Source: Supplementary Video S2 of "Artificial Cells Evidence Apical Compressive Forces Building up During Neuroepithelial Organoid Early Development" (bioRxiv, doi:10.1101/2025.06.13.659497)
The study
The authors grow neuroepithelial organoids from human induced pluripotent stem cells (hiPSCs; line not named). The cells are first gathered into embryoid bodies, then switched to neuroectoderm induction medium (day 0), and later to differentiation and maturation media with added Matrigel. The study examines the mechanical context of early organoid development, partly with cadherin-coated oil microdroplets ("artificial cells") mixed into some embryoid bodies.

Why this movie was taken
It is part of the basic description of organoid culture, covering days 3-5 post induction. The caption mentions no artificial cells or inhibitor for this movie, unlike some others in the set. It shows one organoid in a single panel of greyscale transmitted light (bright field), with no fluorescent marker, so dark and light areas do not report any particular protein. The printed clock runs from 2022-08-24 10:36 to 2022-08-26 11:07, about 48.5 h; the frame interval is not stated. Scale bar 100 µm.

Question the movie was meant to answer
What, if anything, happens to the size, outline and surface of an organoid over this period?

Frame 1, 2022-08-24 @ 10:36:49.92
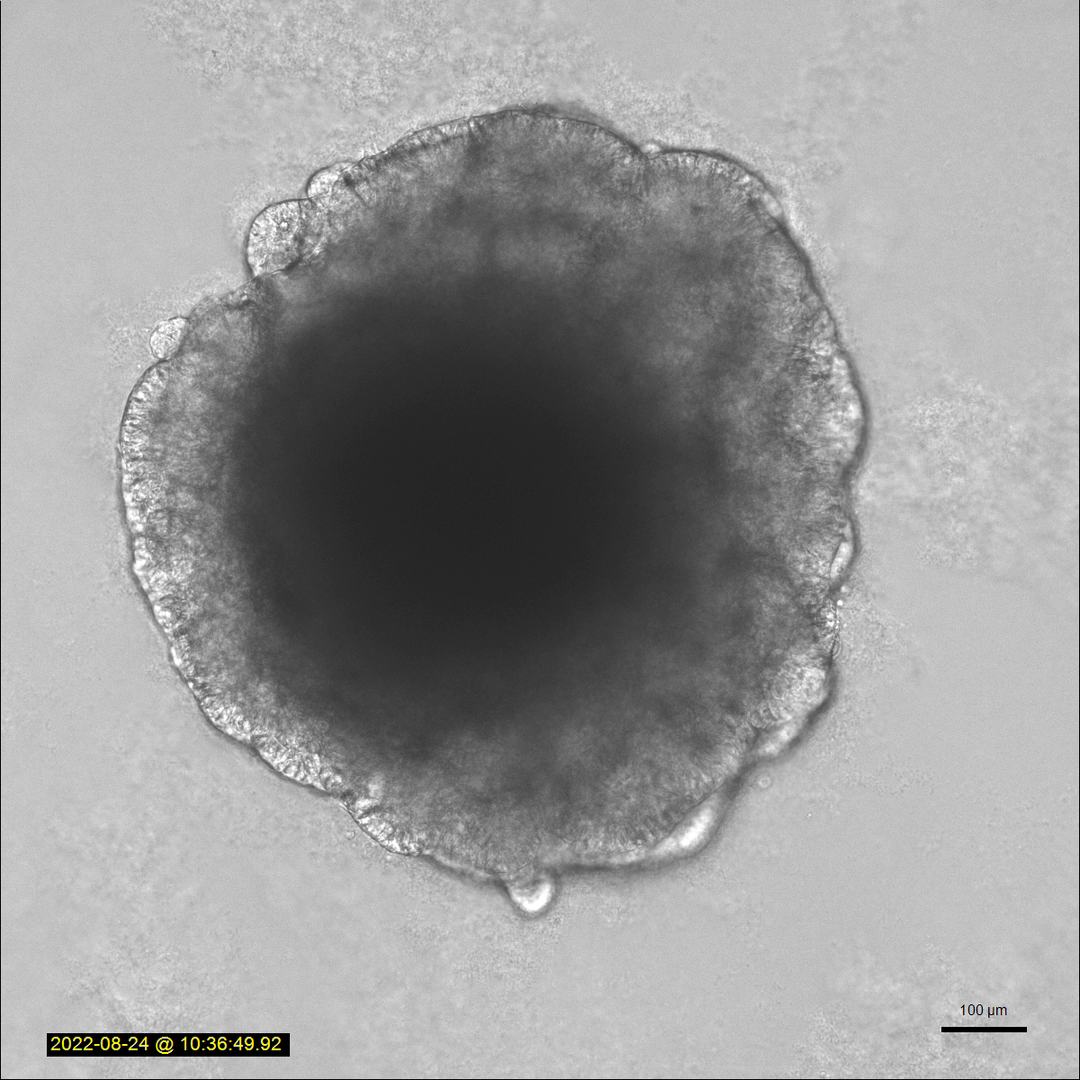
The organoid is a ball of human iPSC-derived cells, three days into neural induction, whose outer cells appear to be organising into an epithelium. In neuroepithelia generally, elongated cells are joined by cadherin junctions coupled to actomyosin, with apical and basal faces at opposite ends. Their nuclei shuttle between these faces through the cell cycle, so the sheet stays one cell thick yet looks crowded. Proliferation enlarges such a sheet, while junctional tension, apical constriction and resistance from the core or surrounding matrix help decide whether it stays smooth, buckles or folds inward. The movie asks how this tissue's size, outline and surface change over the next two days.

The organoid is already about 0.9 mm across and compact. Fine radial striations in its translucent rim fit tall, tightly packed cells perpendicular to the surface, although polarity and neural identity cannot be read without markers. Its outline is gently scalloped, with shallow notches between broad lobes, so the surface is uneven from the outset. A few rounded protrusions, the largest roughly 70 µm wide, may be small epithelial outpocketings or fluid-filled vesicles, or loosely attached cell clusters. The core is opaque mainly because so much tissue scatters light; this alone does not show that its cells are dying.

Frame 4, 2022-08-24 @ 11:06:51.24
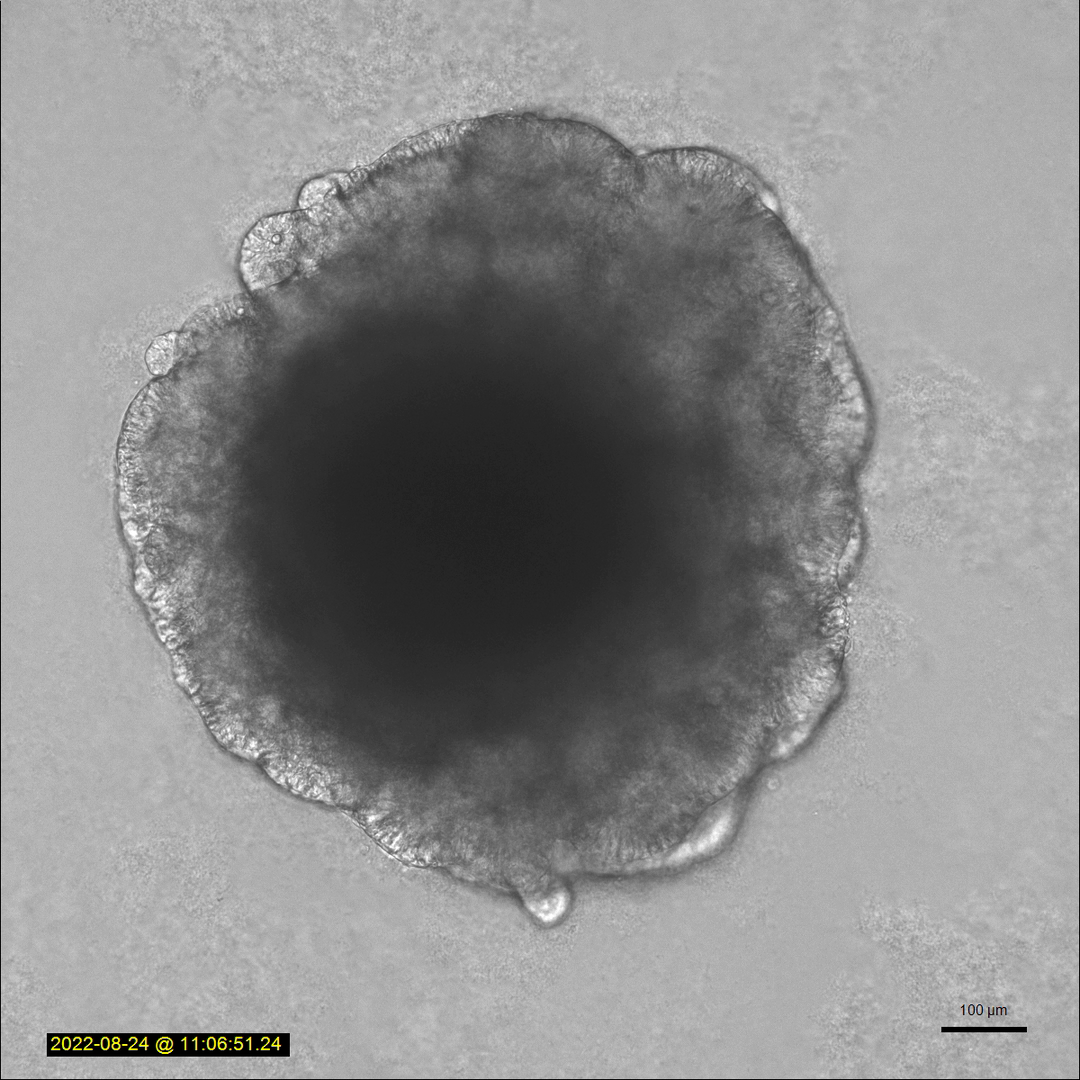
In its first half hour the organoid holds its overall architecture. Its diameter changes by only about 1%, too little to separate growth from a slight turn or focus shift. The lobes and outgrowths move around the rim together, so the whole body has rotated slightly rather than cells migrating along its surface.

The largest outgrowth now shows fine lines radiating from a small, round, bright body near its centre. This favours a small epithelial bud of elongated cells over the loose cluster or simple fluid-filled vesicle I also considered. The central body could be a tiny lumen or an extruded cell, and without polarity markers I cannot tell. The short rim segment beside this bud also looks more convex and more clearly striated. That could be early bulging as crowded cells strain against their neighbours, but the turn may simply have brought it into profile.

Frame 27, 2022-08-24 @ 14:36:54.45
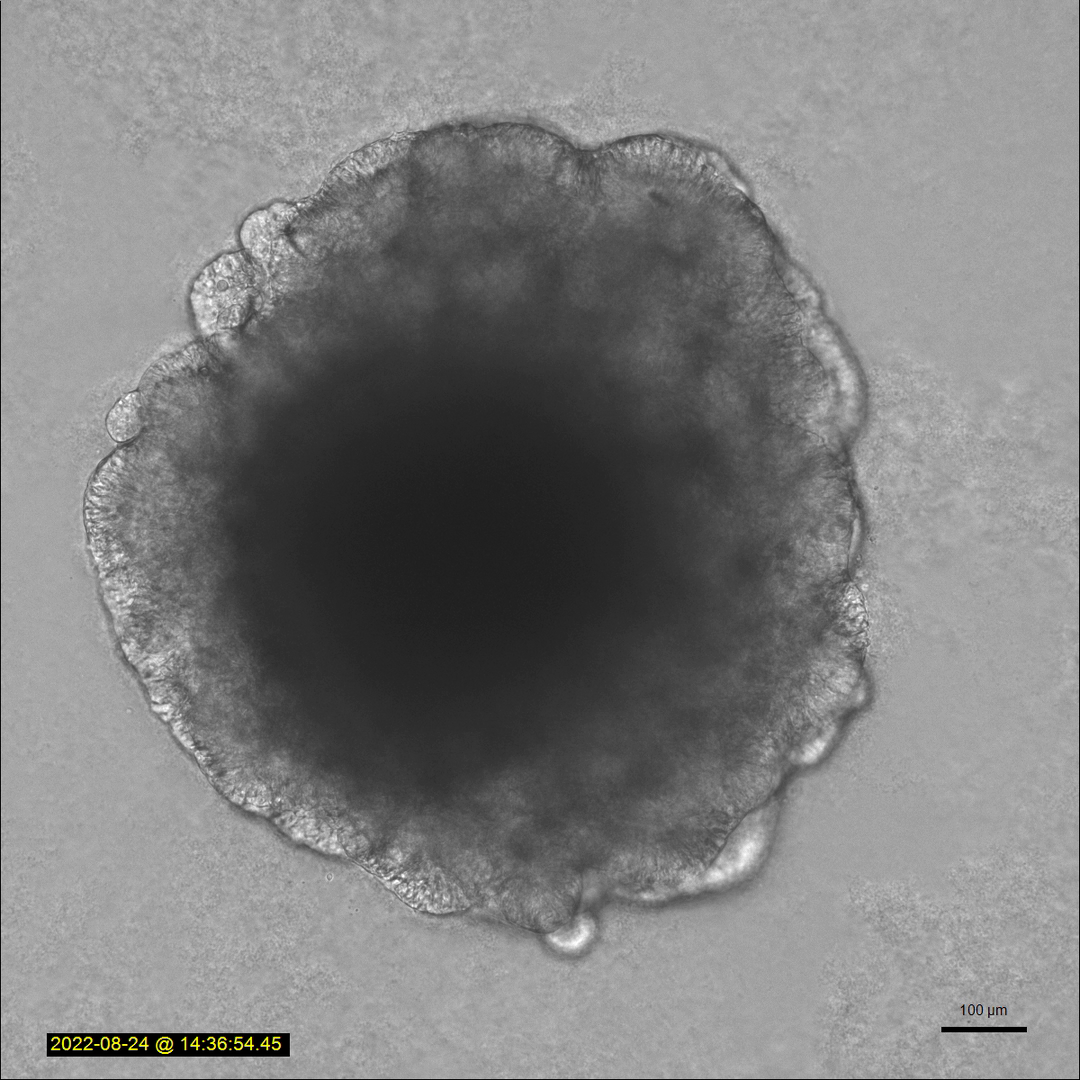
The organoid is now measurably expanding, and its surface cells keep their epithelial order as it does. Its body is about 3-4% wider over 3.5 h, and it grows in height by a similar amount, which makes growth more likely than a turn alone. If the expansion is equal in all directions, volume rises by roughly 10%. Proliferation could supply that, although swelling or slight flattening could contribute.

The rim's tall, radially striated cells form a clearer band, especially along the flank beyond the smallest bud. The lobes persist and the clefts between them remain, while one lobe near the lower pole bulges further. The sheet is probably gaining area faster than the mass beneath can accommodate, but local contraction at the clefts could look similar. The two neighbouring buds enlarge slightly, whereas the smallest barely changes.

The convex segment beside the largest bud has kept its shape through a further 6° turn of the whole organoid, so it is probably a genuine bulge.

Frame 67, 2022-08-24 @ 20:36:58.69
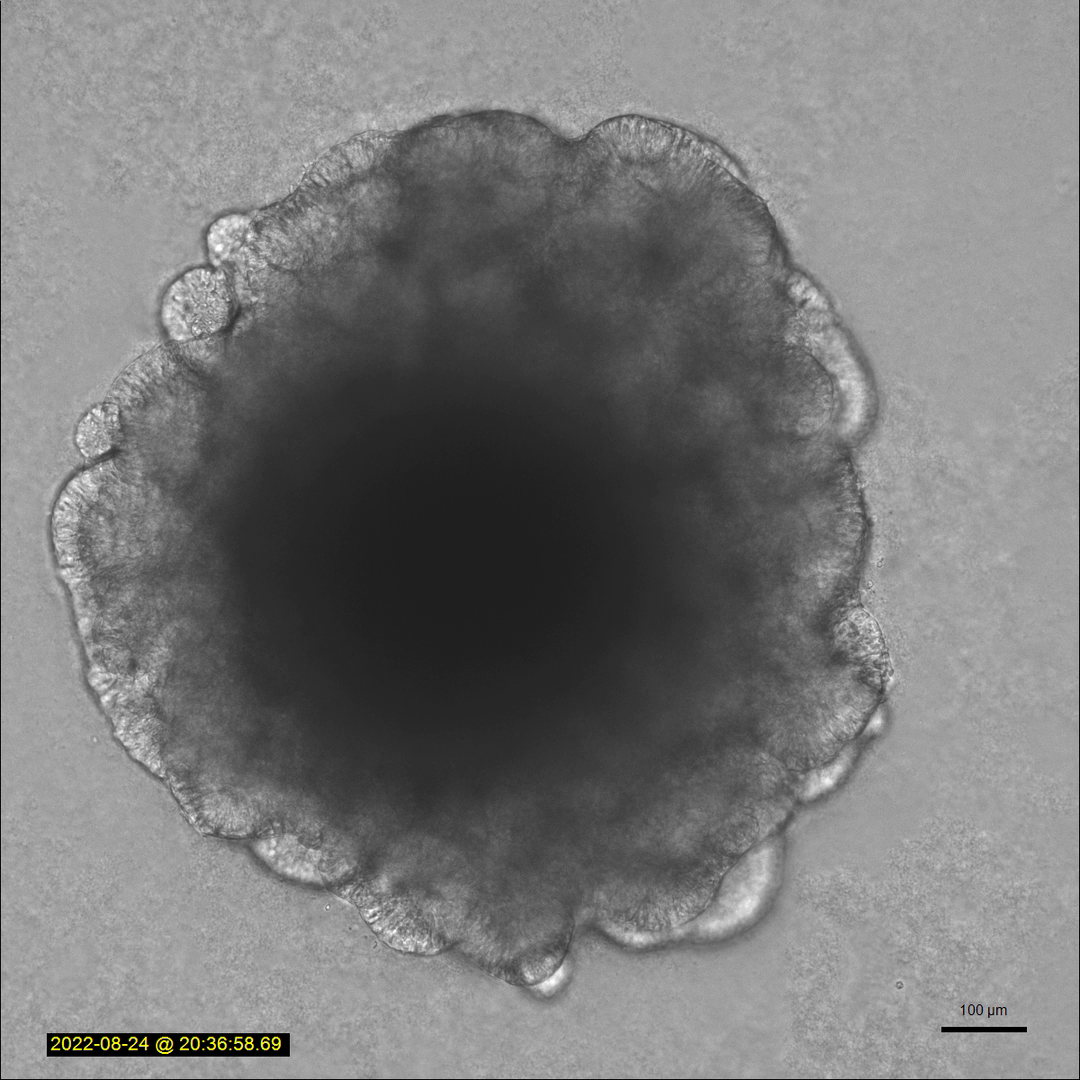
The organoid keeps growing, and its surface folds more as it enlarges. Over six hours its body widens by about 7%, from roughly 0.92 to 0.98 mm, close to the earlier pace. Equal growth in every direction would add about 20% in volume, a rate that cell division could plausibly supply. Tissue in the outer margin spreads by about 5%, against about 3.5% nearer the core, so the periphery is probably expanding most, although flattening could contribute. The opaque core widens too, by roughly 4-10% depending on where its blurred edge is drawn, so it is not a fixed body inside a growing shell.

The body has almost stopped turning, so the same lobes can be compared. At the top, one lobe's crest advances about 20 µm and its adjoining cleft only about 10 µm. The clefts therefore seem to lag behind growing epithelium rather than retract inward, though contractile or anchored cells may hold them back. Along the lower flank, a gently wavy rim gradually resolves into separate, striated lobes.

The largest bud rounds up with little enlargement and now looks granular, which weakens my earlier epithelial-bud reading, unless focus has shifted. A granular outgrowth on the opposite flank enlarges clearly.

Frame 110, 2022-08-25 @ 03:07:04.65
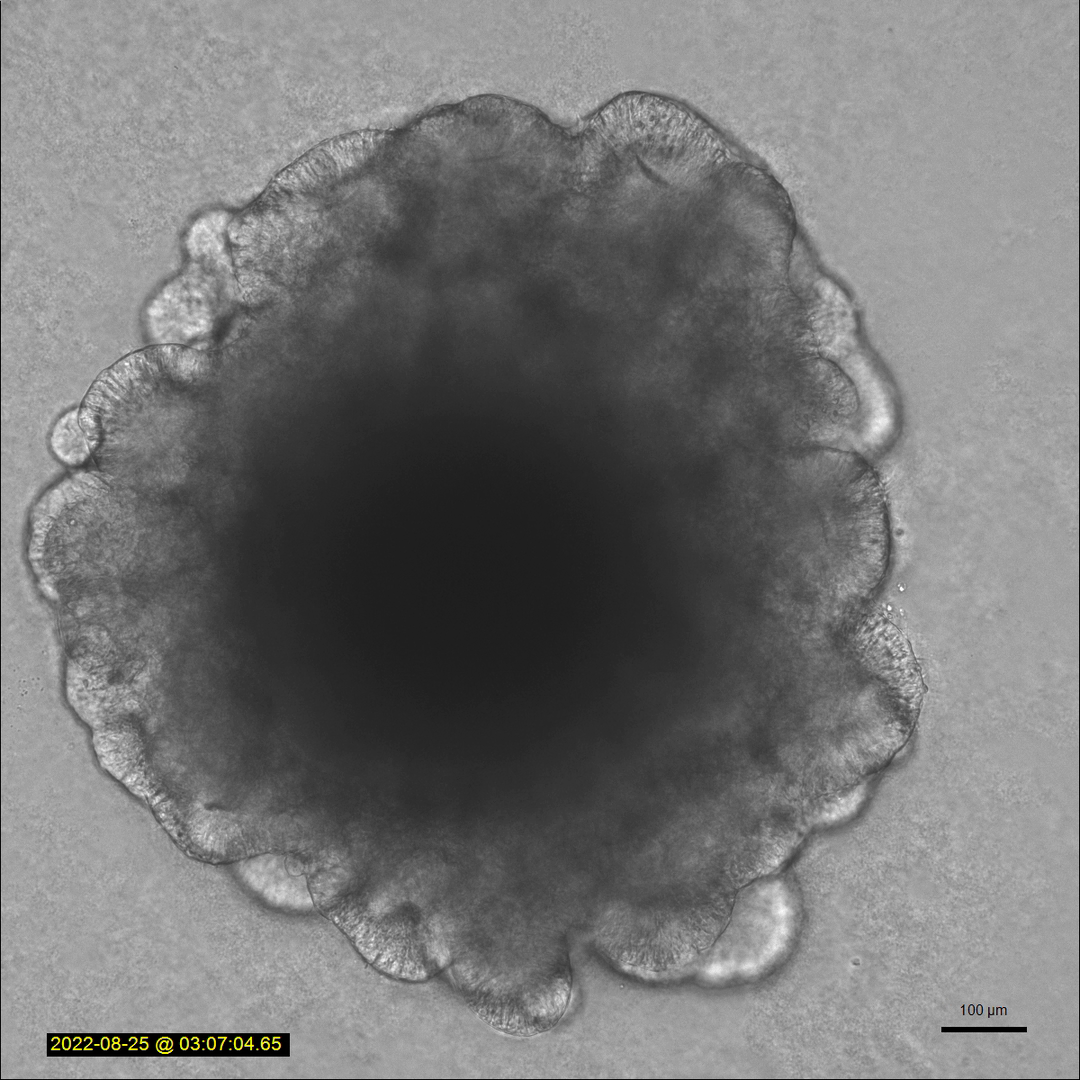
The organoid keeps enlarging at nearly the same pace, and its surface is now breaking into distinct rounded lobes. The body widens by another 7% or so in 6.5 h, to about 1.05 mm, and lengthens slightly less, so sustained proliferation remains the likeliest driver.

The folds deepen because lobes outpace the clefts. The two uppermost crests advance roughly 20-30 µm while the cleft between them moves outward by less than 10 µm, supporting the earlier view that the clefts lag. Previously shallow stretches on both flanks gradually become separate lobes, each bounded by sharper notches.

Within several lobes the striations fan outward, suggesting that cells are becoming wedge-shaped, with narrower inner ends. In the larger top lobe a dark slit about 55 µm long, faint before, becomes distinct roughly 75 µm beneath the crest, just below the band of tall cells. It may be a small lumen that their inner ends face, though better focus could have revealed it. Inner-end constriction could drive the bending, or cells could be splaying passively over a buckled sheet; polarity remains unknown.

The smallest bud hardly grows and is carried outward by the swelling tissue beneath it. The granular outgrowth on the opposite flank broadens further, with a few loose particles nearby, perhaps shed cells.

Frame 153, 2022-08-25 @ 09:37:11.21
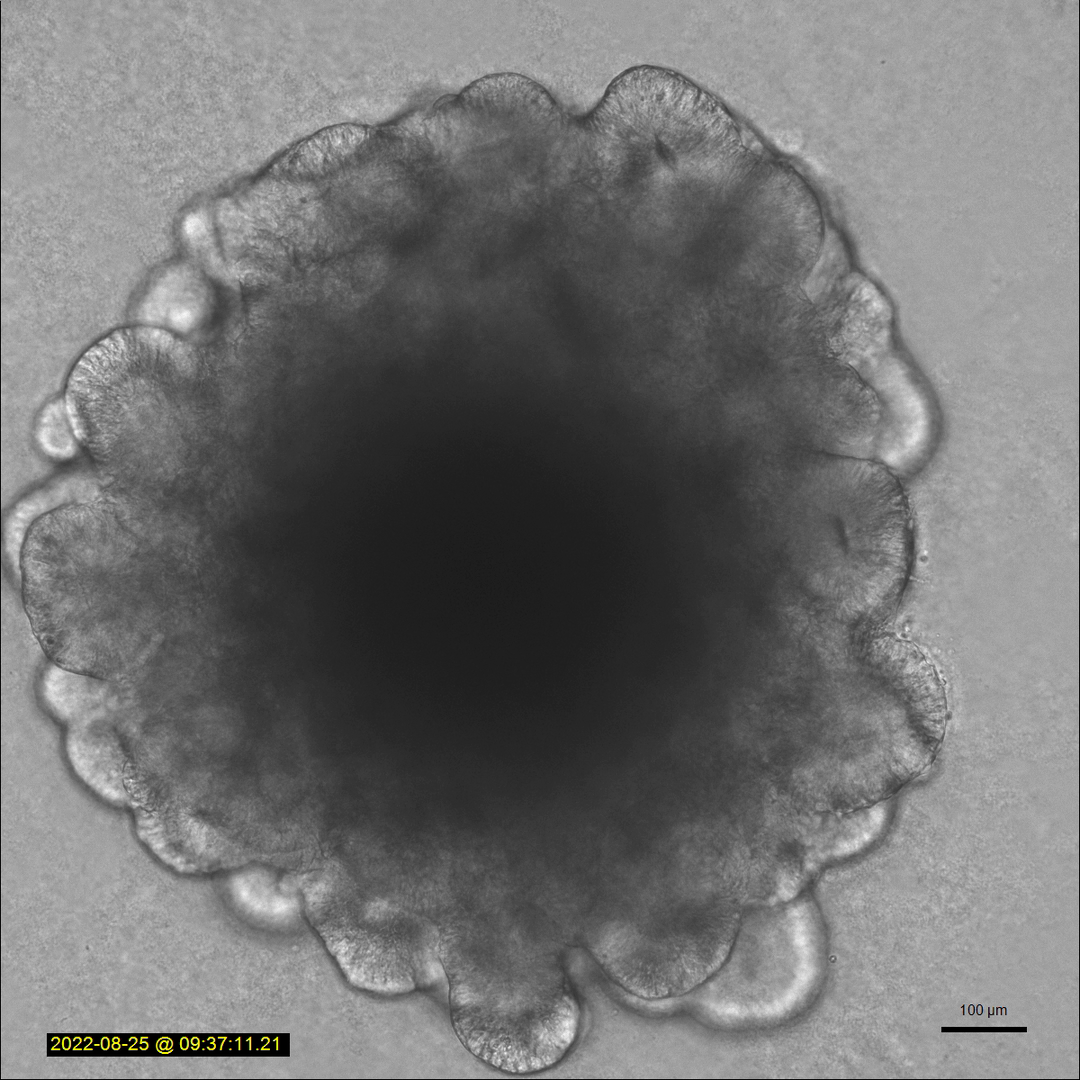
The organoid's epithelium is shifting from shallow scallops to rounded buds as growth continues. The body lengthens by about 7% to roughly 1.2 mm and widens by 4-5%. At the lower pole one lobe advances about 45 µm while the cleft beside it barely moves, leaving a finger-like knob about 150 µm across. The upper cleft moves outward only slightly, so the clefts still seem to lag rather than invaginate. Out-of-focus lobes around the margin show that budding is not confined to the focal plane.

The top lobe's slit now has a counterpart in a flank lobe, each lying about 80-100 µm beneath the surface, near where the radial striations converge. The slits travel with their lobes throughout, and the flank one, about 45 µm long, becomes clearer. They resemble the slit-like apical lumens of neural rosettes, which would put apical faces inward and basal faces outward, as in other Matrigel-treated neural organoids (PMC10646563). That fits inner-end narrowing, but an internal crease could look similar without polarity markers, and apical-out neuroepithelium is also known (PMC10684874).

The smallest bud remains nearly unchanged in size as the lobe beside it swells against it.

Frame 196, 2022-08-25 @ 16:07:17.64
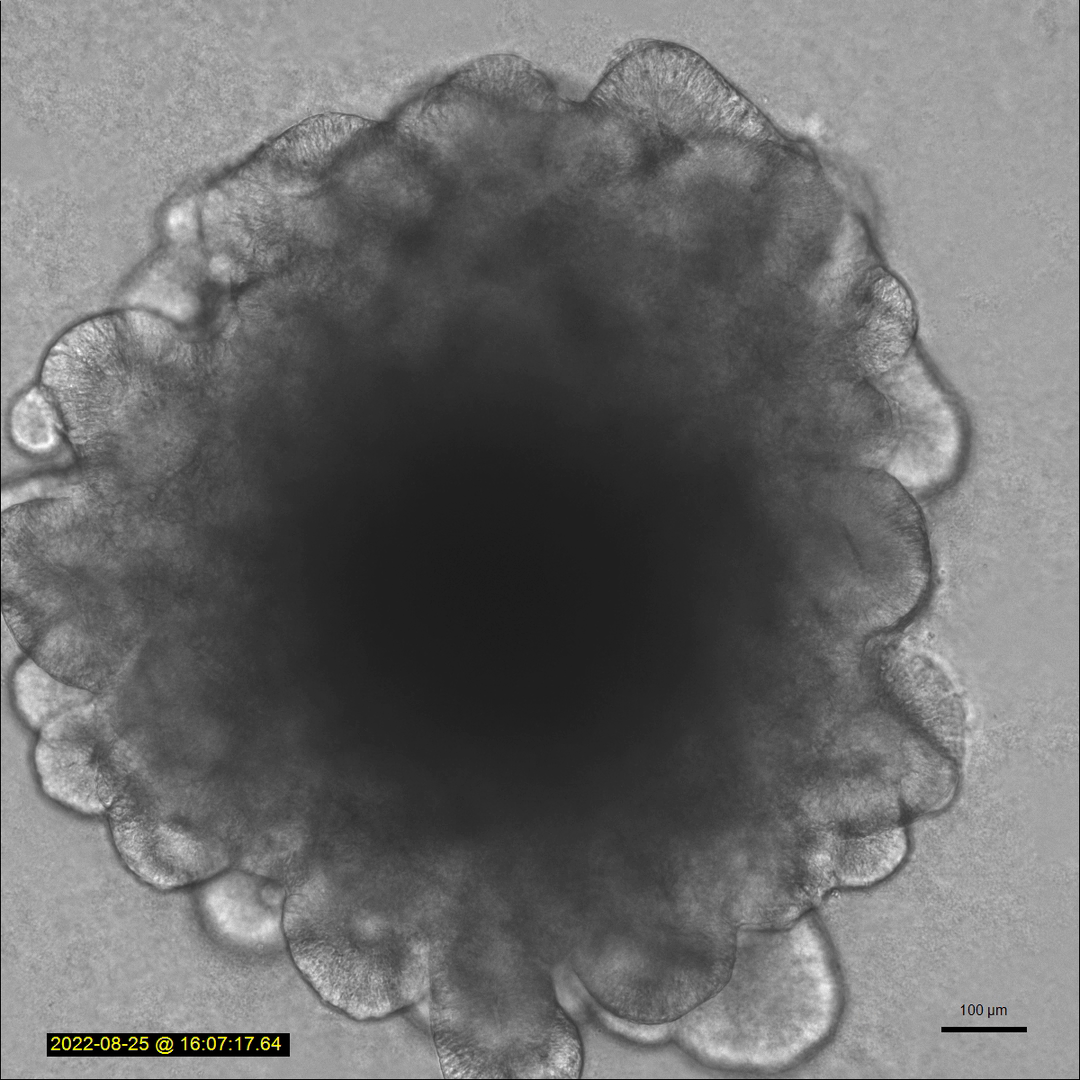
The organoid keeps growing as its epithelium divides into more, rounder buds. Opposing lobes still in view separate by about 5% in 6.5 h, a similar or slightly slower pace. Its farthest lobes now leave the field, so the full diameter can no longer be measured.

The upper crest advances roughly 30 µm and its cleft about half to two-thirds of that, so clefts still lag. An out-of-focus bud beside the lower knob pushes out about 50 µm. Along both flanks, shallow bulges become rounded lobes; some sharpness comes and goes with focus, but their changed outlines persist. Neighbouring buds overlap and crowd together, as expected if epithelial area outpaces the surface available.

In the upper lobe, the slit stays recognisable for most of the interval, its near end about 80-95 µm beneath the crest, then blurs into a dark patch beside the border of an underlying lobe, so its final depth is uncertain. The flank slit is fainter and slightly longer, about 50-58 µm, but has not opened into a wide lumen, so fluid inflation is probably not driving that bud. The outgrowth below that lobe, granular until now, shows fine striations perpendicular to its surface while in sharp focus around 12:37. It is therefore probably a plate of elongated cells too.

